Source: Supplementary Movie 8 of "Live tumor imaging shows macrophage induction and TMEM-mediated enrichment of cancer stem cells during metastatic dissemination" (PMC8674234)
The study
The authors use intravital multiphoton microscopy in living, anaesthetised mice carrying orthotopic MDA-MB-231 human breast tumors to follow cancer stem cells and non-stem tumor cells. All tumor cells express tdTomato as a volume marker (red); the SORE6>GFP sensor adds green, so that cells look yellow to green, when Sox2/Oct4-type stem cell transcription factors are active.

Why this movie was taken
It is part of a set comparing the cell edges and movement of SORE6+ and SORE6- cells, near to and away from blood vessels. This one follows a SORE6- (non-stem) tumor cell, red, close to a blood vessel, white; the methods label vessels with far-red quantum dots. The left panel is the fluorescence image; the right panel is the same field after an edge filter that makes outlines clearer. The printed clock runs from 00:00:00 to 02:42:30 (read as h:min:s), about 3 min 15 s per frame over 51 frames. The exact host mouse strain and scale are not stated for this movie.

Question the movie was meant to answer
How do the shape, edge and position of a non-stem tumor cell near a blood vessel behave over time, and does it form protrusions?

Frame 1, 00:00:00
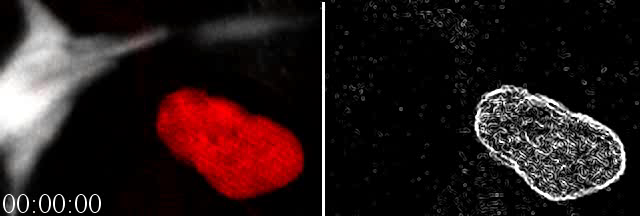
A single non-stem breast tumor cell sits in living mammary tumor tissue beside a perfused blood vessel, with one end closer to the vessel and a dark gap between them. The gap need not be empty, since collagen, stromal cells and other unlabelled material would not show. Cytosolic tdTomato fills the human MDA-MB-231 cell and so reports its volume and outline, and no SORE6>GFP signal is evident, consistent with inactive Sox2/Oct4-type transcription. Quantum dots mark the vessel's plasma space, a broad trunk that tapers into a thinner branch passing above the cell.

Tumor cells in such tissue can crawl by pushing out actin-driven protrusions, gripping matrix and contracting the rear with myosin, or can extend slower, matrix-degrading invadopodia. Vessels matter because their macrophages, growth factors and matrix can promote both in other mammary tumors. The movie asks whether this cell responds in that way without the stem program.

At the start, the cell is elongated and slightly waisted, with a smooth, rounded margin at both ends. The edge-filtered outline is continuous and shows no clear pseudopod or spike, so the cell has no obvious leading edge yet. Its waist might reflect squeezing by unseen matrix or neighbours, but one frame cannot show this.

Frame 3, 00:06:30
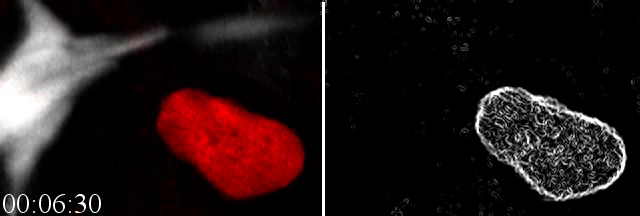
The non-stem tumor cell stays put over these six and a half minutes: both rounded ends hold their position, and neither extends toward the vessel or retracts. The waist on the side facing the thin branch looks slightly shallower, but this is too close to the frame-to-frame flicker of the outline to count as protrusion. The vessel shown is the same picture in each frame, so it marks where the vessel lies but cannot report vessel movement, flow or leakage.

In other carcinoma cells, actin-driven lamellipodia and membrane blebs can change an edge within seconds to minutes, so a large, lasting one would probably show at this sampling, though brief blebs could be missed. The cell therefore shows no sign of fast crawling yet, perhaps because its cortex is stable or the surrounding matrix confines it. Slower invadopodia remain possible. A few small dim patches persist mid-cell, probably organelles, vacuoles or part of the nuclear region holding less tdTomato.

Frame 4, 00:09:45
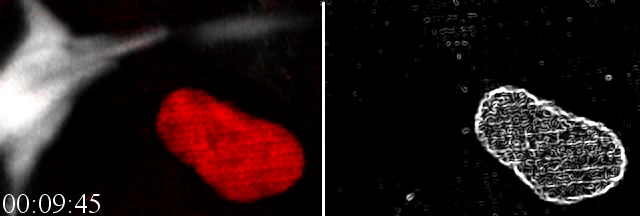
The non-stem tumor cell holds its shape and position for another three minutes. Both rounded ends stay where they were to within jitter, and the small irregularity on the waist facing the thin branch has not grown into a protrusion, which supports reading it as outline flicker. With no end advancing and no opposite end retracting, the cell shows no front-rear polarity. Cortical actomyosin tension and the surrounding matrix could together hold such a margin, though neither is visible here.

The parallel, evenly spaced lines now crossing the cell interior appear abruptly and across the whole cell, so they are imaging interference rather than stress fibres, which cytosolic tdTomato would not label. Because this texture also changes the mid-cell dim patches, my earlier assignment of them is less secure. Lying near a vessel has not triggered visible protrusion in this first ten minutes, but slow invadopodia remain untested.

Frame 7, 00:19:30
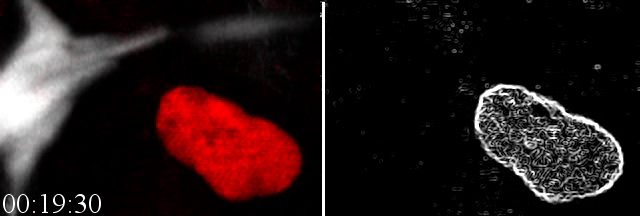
The non-stem tumor cell stays parked near the vessel for another ten minutes, making only slight adjustments to its margin. A shallow dent appears near the end farther from the vessel, on the flank away from the thin branch; it is clearest at 00:16:15 and softer by 00:19:30. Weak cortical actomyosin contraction could draw the edge in this way, but a small focus change could too. By 00:19:30 both ends lie about 2% of the cell's length closer to the vessel trunk than at 00:09:45. Because they shift by similar amounts without a front spreading, passive tissue settling or leftover stage drift explains this better than a crawling step.

The dim mid-cell patches keep their place and look sharper now that the line pattern has faded, so they are probably real structures holding less tdTomato, such as vacuoles, organelles or part of the nuclear region. The brighter cytoplasm beside the waist may be a thicker region, and it has not pushed the outline outward. The cell still shows no clear pseudopod or invadopodium.

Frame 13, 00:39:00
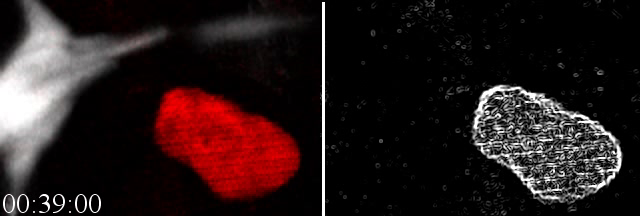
The non-stem tumor cell remains parked beside the vessel through 39 minutes with no lasting change at its waist. The notch facing the thin branch keeps a depth of about 2% of the cell's length throughout, and small differences between frames are no larger than the flicker of the outline. The one slow change is at the end farther from the vessel, which draws in by about 2% of the cell's length while the vessel-facing end holds. Rear retraction during crawling would be matched by an advance at the other end, and none is seen, so this is not a step toward the vessel. Slight rounding under cortical tension, or a small change in focal depth, could produce it.

The mid-cell dim patches are plain at 00:35:45 and fainter at 00:39:00, when line patterning returns and roughens the margin, so their fading and the ragged edge are not biological changes. No spike or invadopodium is present. Vessel proximity alone has still not produced visible polarity.

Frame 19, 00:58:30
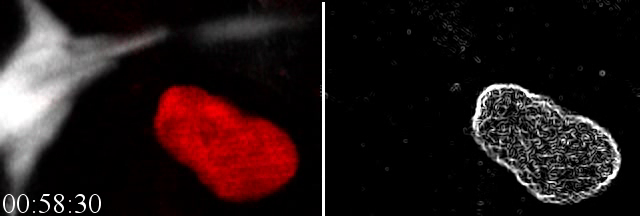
The non-stem tumor cell still holds its place beside the vessel as it nears one hour, and its middle bends slightly instead of tightening. From 00:52:00 to 00:58:30 the notch facing the thin branch deepens from about 2% to 3% of the cell's length, while the hollow in the opposite flank, deepest around 00:42:15 to 00:48:45, fills to about half its depth. The width across the waist scarcely changes, so the two flanks shift in the same direction. A contractile ring would draw both flanks inward, so uneven pressure from unseen matrix or neighbours, or one-sided cortical tension, fits better. A small change in focal depth is also possible.

The dim mid-cell patch is clearest around 00:52:00 to 00:55:15 and then softens, so the structure holding less tdTomato was not lost. Both rounded ends barely move and the vessel-facing end does not lead, so the bending is not linked to a crawling step. No pseudopod or invadopodium-like spike has persisted.

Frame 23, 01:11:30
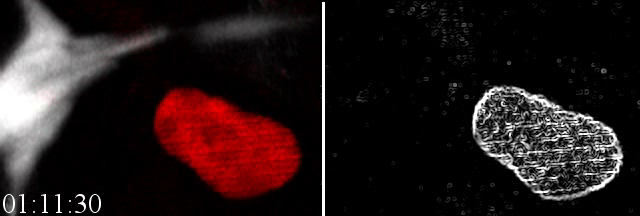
The non-stem tumor cell stays in place beside the vessel through 01:11:30, but its long axis begins to turn. The outline tilts by about 4 degrees, carrying the vessel-facing end away from the thin branch and the far half toward it, and the internal patches appear to turn the same way. Both ends keep their distance along the axis, so the cell pivots without a leading or trailing end. Uneven pressure from surrounding matrix and cells could swing a passive cell this way; leftover rotation of the imaged field is not excluded.

The notch facing the thin branch remains, eased only slightly at 01:08:15 and 01:11:30, while strong line patterning blurs it in the last frame. On its vessel side a low bulge of brighter cytoplasm stands out at 01:05:00, with a shallow dip beyond it, and does not lengthen. The opposite flank stays nearly straight. The dim mid-cell patch persists throughout, favouring a stable structure. With over an hour sampled and no lasting pseudopod or spike, sustained crawling looks absent, while invadopodia too thin to resolve cannot be excluded.

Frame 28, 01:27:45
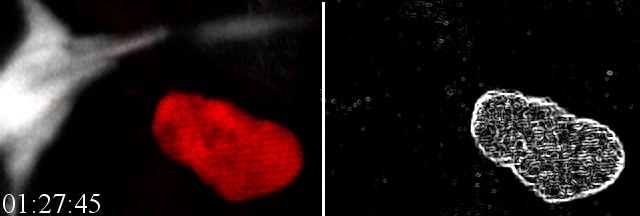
The non-stem tumor cell remains parked beside the vessel but lengthens slightly, by about 3%, mostly because the end farther from the vessel eases outward. That end stays broad and smooth and points away from the vessel, so relaxation of the cell or a small focal change suits it better than a leading pseudopod. The vessel-facing half lies a little farther from the thin branch because the cell continues to tilt; this too is no step toward the vessel.

The flank facing the thin branch looks gently lobed: the low, blunt bulge of bright cytoplasm between the waist notch and the vessel-facing lobe persists, is less distinct at 01:24:30 and is clear again at 01:27:45. It does not lengthen. Uneven cortical tension or local pressure from unseen matrix could shape the cell this way. Several dim mid-cell patches persist, supporting stable structures that hold less tdTomato. The interior lines run obliquely from 01:14:45 to 01:21:15 and then flip direction together, so they remain imaging interference rather than stress fibres.

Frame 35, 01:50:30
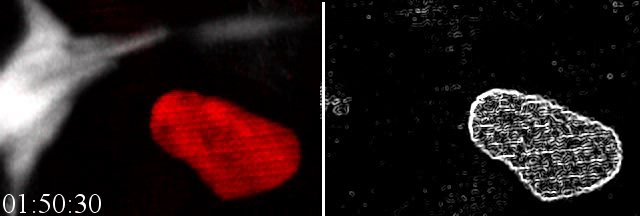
The non-stem tumor cell stays beside the vessel and its mid-cell waist fills in on the flank facing the thin branch. The notch is about 3% of the cell's length deep at 01:31:00, shallower and variable by 01:37:30, and about 1% from 01:44:00 to 01:50:30. The bulge therefore merges into a nearly straight edge toward the far end, while a shallow dip still separates it from the vessel-facing lobe. The cytoplasm fills a hollow and does not extend past the general contour, so this is no pseudopod. The opposite flank stays gently concave, so the cell has not simply rounded up. A shift in cortical tension or in pressure from unseen matrix could do this, as could a slight focal change.

Both rounded ends sit very slightly closer to the vessel trunk by the end, but they shift together by only about 2% of the cell's length. That suits passive tissue settling or residual drift better than crawling. The mid-cell dim patches remain visible to 01:47:15, then blur under renewed line patterning. No spike persists.

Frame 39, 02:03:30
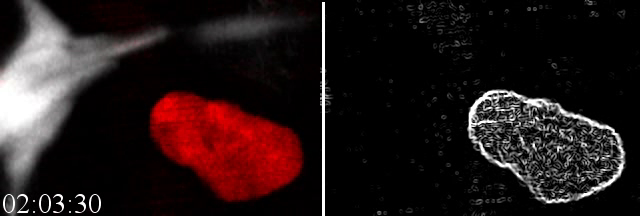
The non-stem tumor cell stays beside the vessel past two hours, and its mid-cell waist stays filled. What stands out instead is the dip between the low bulge and the vessel-facing lobe, which deepens by about 1% of the cell's length by 01:57:00 and remains. The constriction on this flank is thus now closer to the vessel-facing end than the earlier waist. A change in which part of the cell is held by cortical tension or unseen matrix could cause this, though a slow change of focal plane could reveal a different contour.

The end farther from the vessel edges outward by about 2% of the cell's length, mostly between 01:53:45 and 02:00:15, while the vessel-facing end holds still. This margin stays broad and smooth and points away from the vessel, so it probably reflects slight cell relaxation or focal drift rather than a leading pseudopod. Dim mid-cell patches look clear again at 02:03:30, supporting stable structures that hold less tdTomato.

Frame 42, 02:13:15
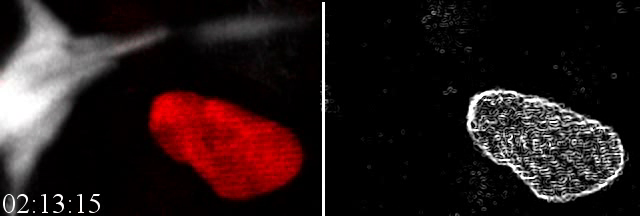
The non-stem tumor cell stays beside the vessel while its vessel-facing end eases outward by about 1.5% of the cell's length, between 02:06:45 and 02:10:00, and is still there at 02:13:15. The far end hardly moves, so the cell lengthens by about 1%. The advancing margin is broad, smooth and rounded. A crawling front would be expected to keep spreading, so slight elongation fits better, and a small change of focal plane could give the same shift. It is too blunt to be an invadopodium.

The flank facing the thin branch changes little: the mid-cell waist stays filled and the dip beside the vessel-facing lobe becomes only marginally shallower under renewed line patterning at 02:13:15. The low bulge there does not extend, as a growing actin-driven pseudopod should over ten minutes. The opposite flank keeps its concavity, and the dim mid-cell patch stays clear at 02:06:45 and 02:10:00.

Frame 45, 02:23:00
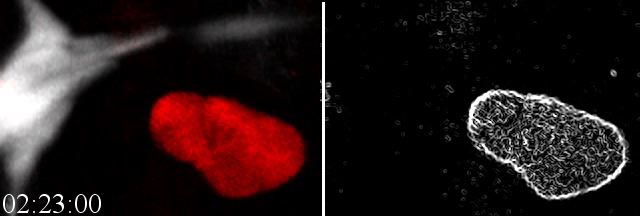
The non-stem tumor cell stays beside the vessel and the neck behind its vessel-facing lobe becomes more marked. The dip facing the thin branch deepens from about 1% to 2% of the cell's length by 02:16:30, softens slightly at 02:19:45 and is distinct at 02:23:00, when the opposite flank's hollow is also deeper. The original mid-cell waist stays filled, so this is a constriction in a new place. Over the same ten minutes the long axis turns by about another 3 degrees.

The dim seam running inward from the dip toward the mid-cell patch reaches its strongest contrast, setting the vessel-facing lobe apart from the larger far lobe. The cell is probably thinner there, perhaps folded around unseen matrix or held by cortical tension. Two closely apposed cells could look similar, so treating this as one cell is an assumption. Cytokinesis is unlikely, because the neck is still broad and a cleavage furrow would normally narrow much faster. The vessel-facing end settles back by about 1% of the cell's length, and no pseudopod or spike appears.

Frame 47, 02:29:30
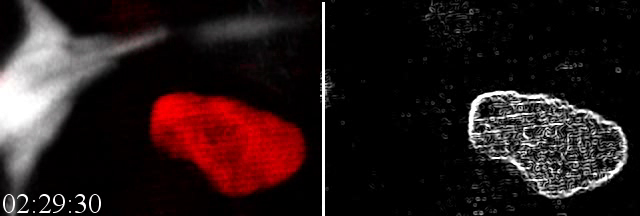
The non-stem tumor cell stays parked beside the vessel, and its two flanks change in opposite ways without producing a protrusion. The dip facing the thin branch eases by 02:26:15 and stays shallow at 02:29:30, while the hollow in the opposite flank deepens to about 4% of the cell's length and the long axis turns by another 2 degrees. Both rounded ends hold their positions. The cell is therefore bending and pivoting slightly about its neck rather than relaxing, as uneven pressure from matrix or neighbours, or one-sided cortical tension, could make it do.

The vessel-facing lobe also brightens with tdTomato relative to the rest of the cell, suggesting that it is thicker or better centred in the focal plane. The seam inward from the dip looks fainter at 02:29:30, but that frame is smeared by strong line patterning, so it cannot decide between a fold in one cell and a boundary between two apposed cells. The mid-cell dim patch remains visible. No spike appears.

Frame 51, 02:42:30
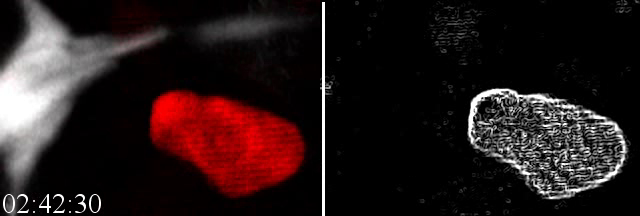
The non-stem tumor cell ends the movie still parked beside the vessel, with the neck behind its vessel-facing lobe more sharply notched. The dip facing the thin branch is shallow at 02:32:45 and deepens steadily to about 2% of the cell's length at 02:42:30. The lobe stands out because the flank beside it dips and its tdTomato is bright, not because it advances: both ends hold position to within about 1%. The opposite flank's hollow becomes a little shallower. The dim seam between lobe and body is visible again from 02:32:45, so its fading a few minutes before was not lasting, and one folded cell or two apposed cells both remain possible. Line patterning and a possible focal shift limit finer reading.

Over 2 h 42 min, the cell turns slightly, lengthens by a few percent and moves its constriction from mid-cell to the neck of this lobe, probably under varying cortical tension or tissue pressure, without net travel or a lasting pseudopod. Here, vessel proximity was not enough to trigger visible protrusion. One cell in one optical view cannot show whether lacking the stem program is the cause, and invadopodia below resolution or out of plane remain possible.

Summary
A non-stem MDA-MB-231 tumor cell, reported by cytosolic tdTomato without evident SORE6>GFP, lies beside a quantum-dot-labelled vessel. Elsewhere, tumor cells move by coordinating actin protrusion, adhesion and myosin contraction, often helped by perivascular cues. Here the cell starts elongated and waisted (00:00:00) and stays in place: its centre never strays by more than about 3.5% of its length from where it began.

Three slow changes run through the movie. The long axis turns by about 10 degrees after 00:58:30, more nearly parallel to the thin branch. The mid-cell notch facing that branch fills between 01:31:00 and 01:44:00 and does not return; a dip nearer the vessel-facing end takes its place by 01:57:00, and the neck there ends about 10% narrower than at 00:45:30. The cell also lengthens by about 4 to 5%. Varying cortical tension or tissue pressure probably drives this. Drift in depth may contribute, since the cell's edge becomes sharper over the movie, and the vessel is one unchanging picture, so it cannot reveal tissue movement.

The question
The movie answers it partly. This non-stem cell near a vessel stays in place, keeps a smooth, rounded, bluntly lobed edge and forms no clear pseudopod, spike or invadopodium-like extension (00:00:00, 01:27:45, 02:13:15, 02:42:30). Nothing sticks out from its rounded body by more than about 3% of its diameter, whereas the SORE6+ cell of Supplementary Movie 6, filmed at similar intervals away from vessels, sends out spikes of up to about 30%. The authors describe this cell as amoeboid without spike-shaped invasive protrusions; the smooth shape agrees, but crawling is not seen. Its vessel-facing end advances by about 4% of the cell's length between 00:19:30 and 02:13:15, at most a very slow, blunt extension. Earlier intravital work on MDA-MB-231 tumors found small, invadopodium-like protrusions only in slowly moving cells, nearly all within 100 µm of a vessel [PMC4227649], so closeness to a vessel may permit protrusion without being sufficient. Thin or out-of-plane protrusions cannot be excluded, and two single cells in different places cannot show that the stem program causes the difference.

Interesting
First, the constriction moves toward the vessel-facing end, and a dim seam there sets off a lobe whose tdTomato signal, relative to the cell median, rises by about a quarter. The cell may be folding around matrix and thickening at that end, or two apposed cells may be present. Confidence is good in the shape change and low in its cause. Membrane and nuclear labels, z-stacks and collagen second-harmonic imaging would test this.

Second, the cell turns and its vessel-facing end creeps outward while the far end finishes almost where it was at 00:19:30. This could be weak polarity, passive reshaping by surrounding tissue, or rotation and depth drift of the field. Confidence is low to moderate; 3D tracking against live tissue landmarks, and blocking EGF or CSF-1 signalling, could separate them.

Third, a faint tdTomato haze beside the vessel, where the branch leaves the trunk, grows by about half in the last 30 minutes. Another tumor cell may be moving in beside the vessel, or one may be drifting into focus. Confidence is moderate in the signal and low in its source; a z-stack there would decide. Vessel leakage cannot be judged, because the vessel picture does not change with time.

